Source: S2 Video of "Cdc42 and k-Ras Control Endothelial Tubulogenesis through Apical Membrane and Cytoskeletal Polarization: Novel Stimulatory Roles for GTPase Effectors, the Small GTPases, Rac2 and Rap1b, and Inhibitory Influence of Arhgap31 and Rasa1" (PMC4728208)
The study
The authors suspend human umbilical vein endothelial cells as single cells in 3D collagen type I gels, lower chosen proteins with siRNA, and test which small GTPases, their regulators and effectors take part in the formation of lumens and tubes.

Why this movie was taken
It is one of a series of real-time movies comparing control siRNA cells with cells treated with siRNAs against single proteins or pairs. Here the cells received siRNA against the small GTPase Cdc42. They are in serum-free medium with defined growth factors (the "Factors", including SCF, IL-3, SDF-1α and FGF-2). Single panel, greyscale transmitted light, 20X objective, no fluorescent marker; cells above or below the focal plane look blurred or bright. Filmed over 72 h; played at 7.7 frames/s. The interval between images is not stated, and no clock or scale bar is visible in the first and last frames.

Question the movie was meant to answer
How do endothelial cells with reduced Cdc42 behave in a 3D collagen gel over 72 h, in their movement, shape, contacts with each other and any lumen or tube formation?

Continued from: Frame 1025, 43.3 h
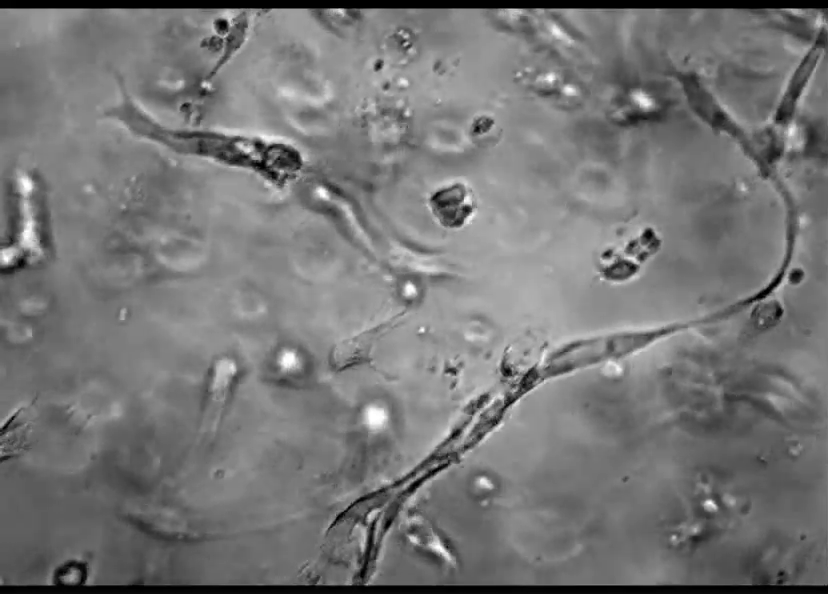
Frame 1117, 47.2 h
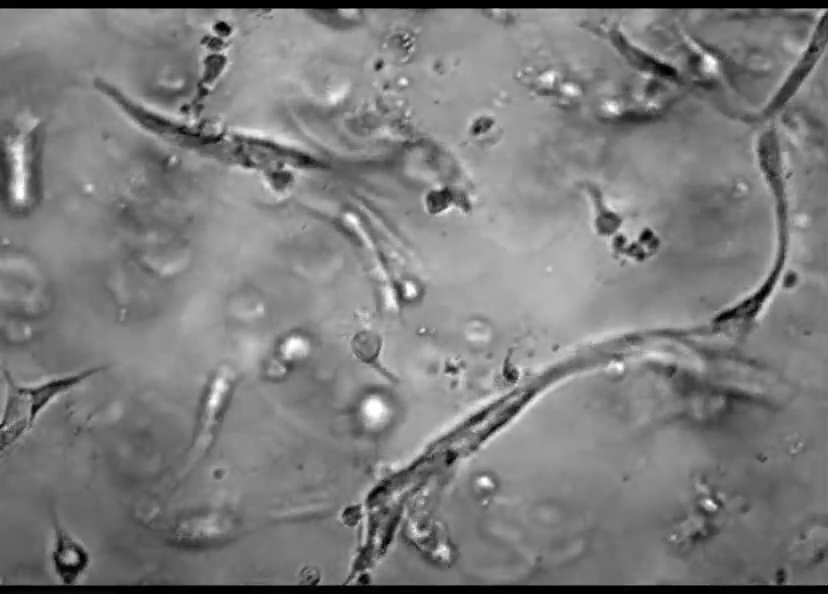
The Cdc42-depleted cells keep the long chain going by repairing it, so its joints are dynamic but not hopelessly weak. The rounded cell beside the bend is taken into the right limb by about 44.4-44.8 h. The limb frays from 43.9 h and splits around a clear gap at 45.8 h, while its link to the lower chain becomes barely traceable. By 46.5 h the limb is a single cord again and its bend cell has reached the chain with a pointed foot. The gap closes too quickly to count as a stable lumen and probably lay between two processes. At the top, the limb's connection to the forked arms narrows.

The pale segment narrows by about 45.2 h, then shows smooth paired walls again, and the lower cord also smooths around a pale stripe. A narrow lumen remains possible, but so does aligned cytoplasm.

Beside the inert fragments of the former upper-right body, the living cell rounds up and then polarises into a teardrop with one process pointing away from them, though its body has not yet left. The upper-left cord's rounded rear spreads into a new process as the compact central cell elongates toward it, so polarity can still be reset.

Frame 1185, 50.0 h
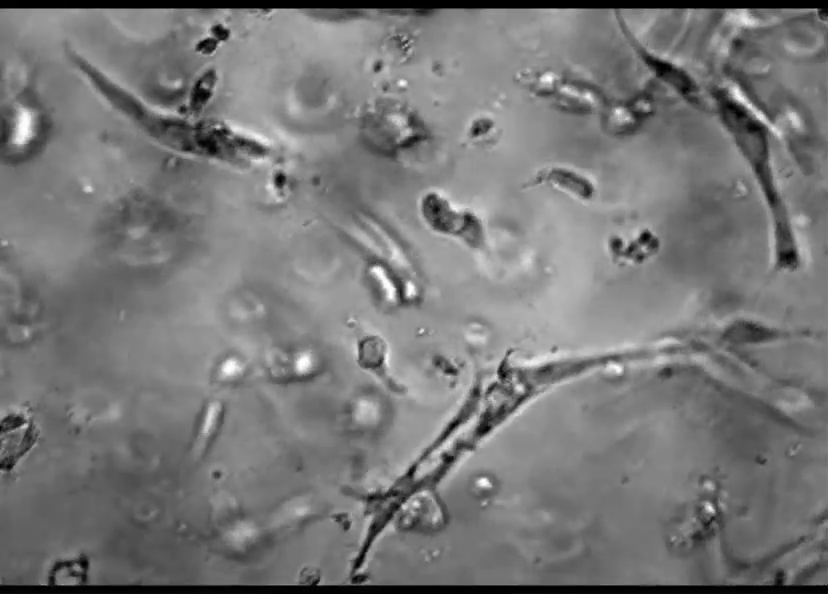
The Cdc42-depleted cells have broken the long chain at its repaired joint, so the connection made by 46.5 h lasted only a few hours. The right limb's broad foot narrows on the lower chain by 48.6 h, parts by about 49.3 h, then recoils and straightens. Its upper end meanwhile loses the right-hand arm by 48.1 h and thickens into the left one. Tension along a stronger upper link probably peeled off the weaker lower junction. The lower chain keeps its course, and a dark cell body now lies at its free end.

The lower cord opens a long pale space between two dark margins from about 48.6 h. This is a renewed lumen candidate, but the left margin ends in a free tip at 50.0 h, favouring two separating strands around collagen.

The teardrop cell forks, keeps its leading branch and pulls in its rear, clearing the remnants. The central compact cell holds a bright, dark-walled pocket from about 47.8 to 49.9 h, either a large vacuole or the cell folded around collagen, and sends out a long process by 49.3 h; pocket and process are being lost by 50.0 h.

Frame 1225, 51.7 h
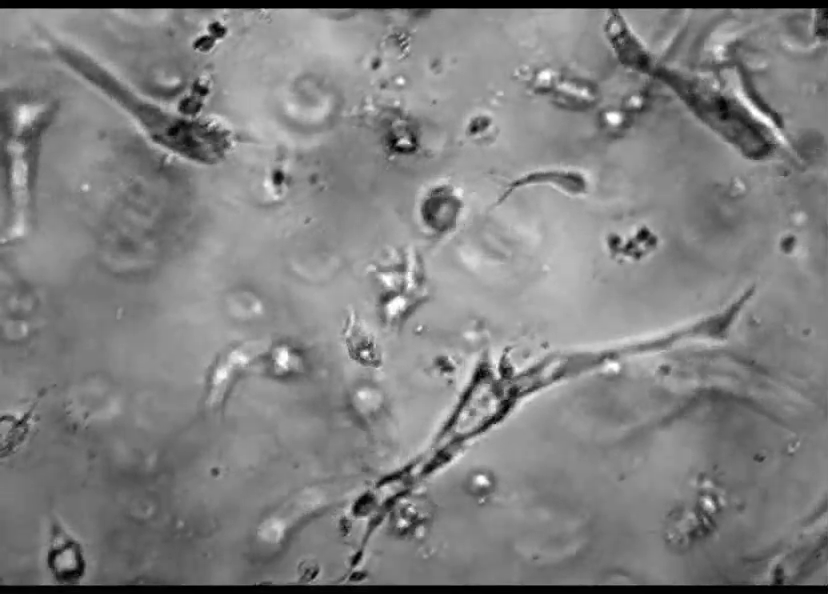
The Cdc42-depleted cells resolve the broken joint by retraction on one side and fresh probing on the other. The right limb pulls its free foot up toward the forked arms, leaving a dark fragment where it ended, and thickens, as expected when actomyosin hauls in an unanchored rear. The lower chain's end cell withdraws its outward process by 50.9 h, then points a new, forked tip toward the limb's former position, without reaching it.

The lower cord's long pale space divides into short compartments from 50.9 h. By 51.7 h most of it has narrowed, leaving a dark-edged triangle near the bend. Its granular interior could be flattened cytoplasm, so a stable lumen is still not shown.

Single cells also switch polarity. The small tailed cell left of the cord reverses its process and briefly displays a ring-edged compartment, possibly a vacuole. A long cell above it collapses by 50.6 h, then sprouts blunt projections. The teardrop lengthens its leading process toward the central cell, which rounds up.

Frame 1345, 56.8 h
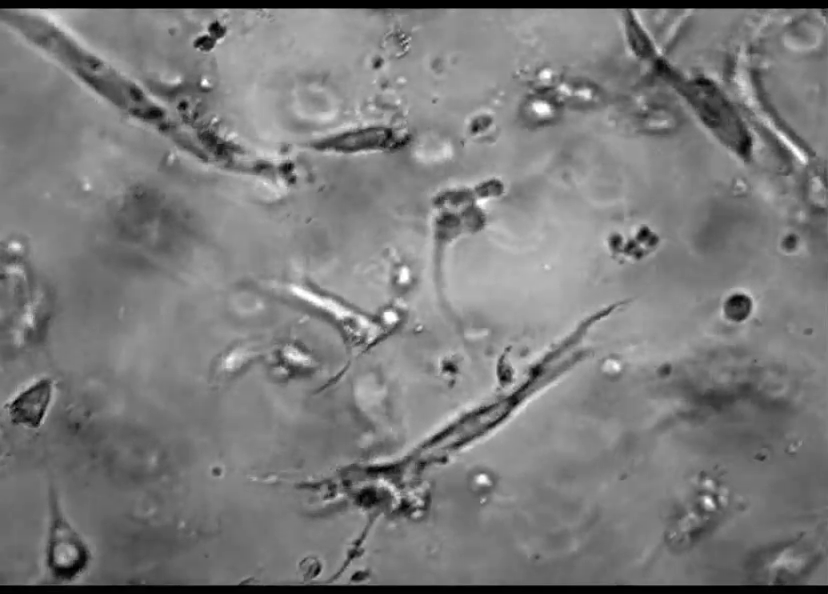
The Cdc42-depleted cells lose the lower chain's leading cell, then regrow a front from the cells behind it. The outer arm still spans the gel at 52.7 h, but by about 53.1 h its end cell is a separate teardrop, which rounds up, while the chain has recoiled. Actomyosin tension probably broke a weak junction. New protrusions extend by 54.3 h and end in two tips by 56.8 h.

The triangular space closes by 52.6 h, so it was not a stable lumen. Later pale slits shift between dark margins, and the divided tips favour aligned cells or processes over one hollow tube.

The central cell touches the bright spiky cell by 52.6 h, withdraws after about 54 h, and extends a long process downward as the teardrop joins it. Its body is lobed by 56.8 h, suggesting blebbing or early death. The upper-left cord advances late toward a newly elongated spindle that points back at it, a short gap still between them; the cord's paired walls around an even interior make it a fresh lumen candidate, still unproven.

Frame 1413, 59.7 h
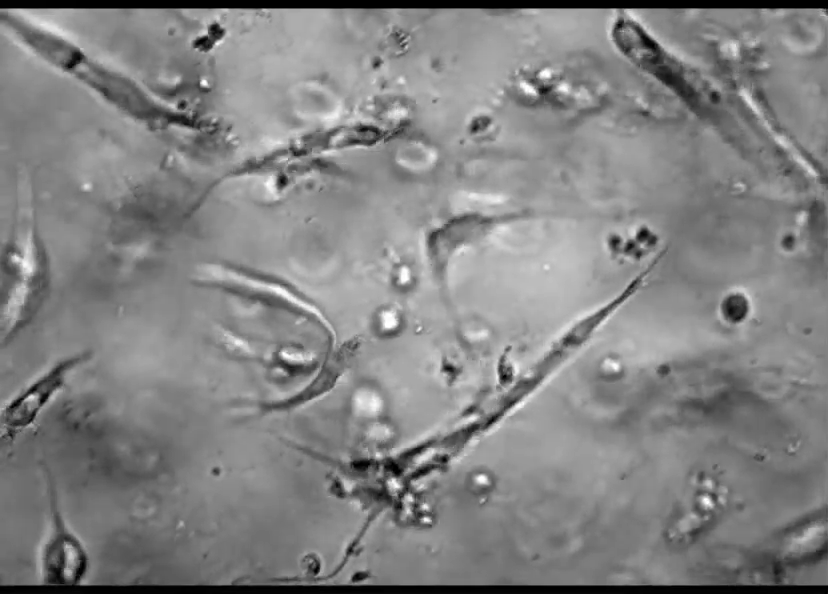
The Cdc42-depleted cells recover from contraction and repolarise, but still trade partners rather than build one tube. The central cell was blebbing, not dying as I suggested at 56.8 h: its lobes are resorbed by about 58.2 h as it sends out a sideways process, then it spreads along that axis by 59.7 h, keeping its old tail. Blebbing probably reflected high cortical actomyosin tension, relieved as new adhesions formed.

The upper-left cord reaches the spindle at about 58.2 h, but by 58.7 h the spindle extends past its tip and the cord draws back. The cord's end cell may have changed partners, or the spindle simply grew.

The lower chain's two tips become one longer front. A broad side arm with clear compartments appears at 57.8–58.2 h and is gone by about 59.2 h, so these spaces were transient. Pale compartments in the spindle could be vacuoles; no continuous lumen is evident.

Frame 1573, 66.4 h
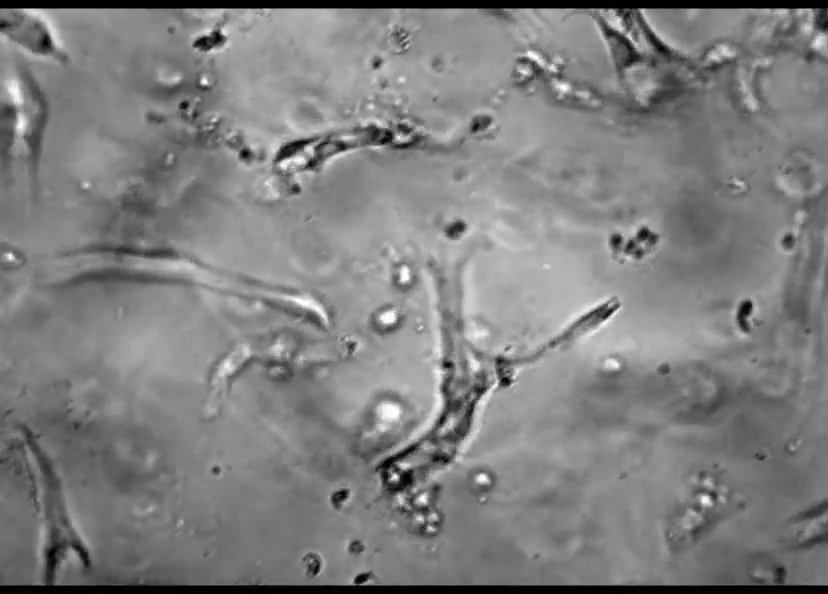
The Cdc42-depleted cells still join chains and share a branch point, so assembly continues late at this level of knockdown. The central cell commits to its tail: its body shifts down that axis by 61.9 h, leaves a dark fragment at the old bend, and meets the lower chain by about 63.0 h, then gives up its sideways process. By 64.2 h they form a Y with a thick junction. The chain's outer arm thins to a thread as its end cell reaches outward, then shortens by 66.4 h without detaching, consistent with actomyosin pulling through a surviving adhesion.

Compartments crowd the junction at 64.2 h. Below them, one elongated pale space opens between two dark margins from about 64.4 h, stays clear to about 65.9 h and is nearly closed by 66.5 h. It is the best-outlined lumen candidate of this interval, but it could equally be a slot between two cords, and it did not last. The central limb has paired walls around a pale interior, and its upper end splays by 66.4 h, so a flattened or forking process fits as well as a lumen.

Elsewhere retraction prevails. The upper-left cord withdraws beside a trail of fragments, its former partner contracts into ring-edged lobes before re-elongating, and the curved cell pulls in its lower arm after 64.2 h and straightens.

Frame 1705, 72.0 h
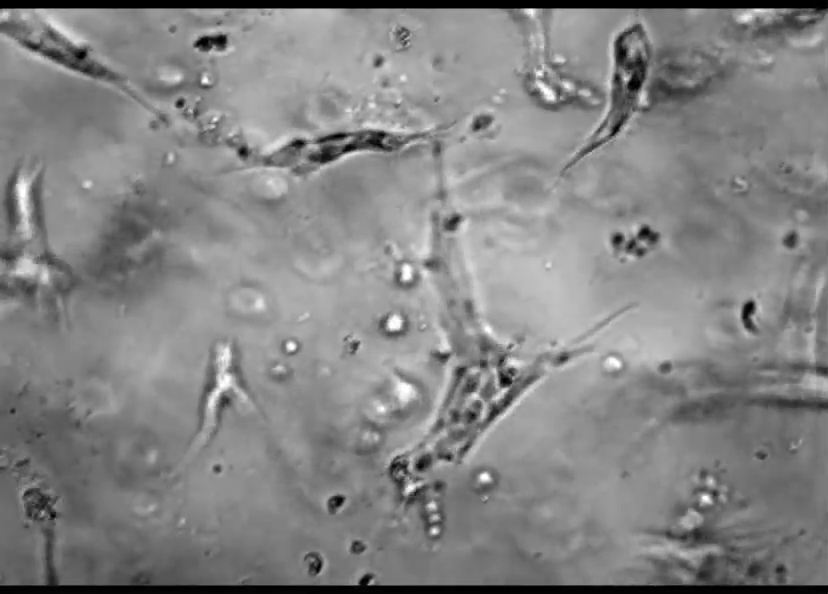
The Cdc42-depleted cells end the 72 h still inventing new links, but without a convincing shared lumen. The central limb's splayed end was a forking tip: it splits in two by 67.2 h, keeps the left prong to about 70.5 h, then drops it for a straight upward process that appears to reach the spindle at upper centre, the upper-left cord's former partner, by 72 h. Competition between adhesions, probably Rac1-driven, would explain this choice. Its paired margins around an even interior persist, leaving a lumen or flattened cytoplasm possible.

At the junction below, a pale slot reopens at 67.5-68.3 h, then the body broadens along the outer arm and fills with ring-edged compartments by 72 h. These are plausibly vacuoles that have not coalesced, or gaps between overlapping cells.

The straightened cell at left pulls back into a neighbour at the field edge, a small bent cell beneath it sheds an arm and forks, and a cell at upper right advances behind a spiky front that narrows to a point.

Migration and contact therefore survive this knockdown, while stable tubes are not seen. In the paper's control siRNA movies, broad branched structures with clear interiors persist, so the shortfall fits a need for Cdc42 in lumen opening, though single fields cannot measure it.

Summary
Endothelial cells in collagen normally grip matrix through integrins, cut paths with MT1-MMP, join neighbours and open a shared lumen, partly by fusing vacuoles, with Cdc42 linking actin, polarity and vesicle delivery. These Cdc42-depleted cells began mostly round, single or in small clusters (0 h). By 3.5 h they extended and withdrew protrusions, and between 6 and 15 h they compacted into groups and joined short chains. Links then turned over: a slender cell that migrated out of an upper-right cluster by 17.9 h reached the central group by about 26.5 h as a widened strand, but had shortened into a compact cell by 38.2 h. A forked leading cell brought two cords into one chain by 41.3 h. The chain's repaired joint parted by about 49.3 h, probably under actomyosin tension, and the lower part lost its end cell by 53.1 h and regrew a front. The central cell joined it in a Y by 64.2 h. At 72 h the junction held many pale compartments, but no convincing continuous lumen. Residual Cdc42 or Rac1 may sustain the motility.

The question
The movie answers this partly. Cdc42-depleted cells survive in many places, elongate, branch, migrate and make multicellular contacts (16.1, 36.0 and 50.0 h), so none of these is abolished. Discrete clear spaces open but last about two hours or less, as at 34.4-35.9, 47.8-49.9 and 64.4-66.5 h, while longer-lived pale strands cannot be told from flattened cytoplasm, and the junction at 72.0 h stays compartmented. The clearest reading is cord assembly without a demonstrated stable, shared lumen. In the paper's two control siRNA movies, cells build broad, branched structures with clear interiors that are still there at 72 h, so the missing lumen fits a need for Cdc42. Thin links also part in a control movie (about 49-51 h), so unstable contacts alone are not clearly a knockdown effect. Other work agrees in direction: drugs inhibiting Cdc42 and Rac together interfere with vacuole and lumen formation (PMC7307772). Single fields in one focal plane, with no knockdown level shown, cannot give the size of the effect.

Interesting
1. Cells accumulate separate compartments at the junction (64.2 and 72.0 h). Vacuoles may form but fail to fuse or reach an apical surface; gaps between cells could look alike. Elsewhere, blocking MT1-MMP stops lumens with much less effect on vacuoles (PMC7307772), so vacuoles and lumens can be uncoupled. Controls also carry compartments, but inside broad tube-like structures. Confidence is low to moderate. Confocal imaging with a membrane label, podocalyxin and fluid-phase dextran would distinguish these, alongside controls.

2. Links fail as neighbouring cells shorten or recoil (about 49.3 and 53.1 h). Junctions may be too weak for the actomyosin load, or matrix grip may fail first. I am confident of the separations, less so of the cause, and control links break too, so break rates must be counted in both. VE-cadherin and integrin reporters, low-dose myosin inhibition and siRNA-resistant Cdc42 rescue would test it.

3. Cells choose between competing forks, as the central limb did when it split by 67.2 h and dropped its left prong after about 70.5 h. Directional choice may need little Cdc42, with Rac1 compensating. The behaviour is clear; the mechanism is a guess. Rac1 and Cdc42 activity sensors, single-cell knockdown measurement and combined Rac1 depletion would test it.

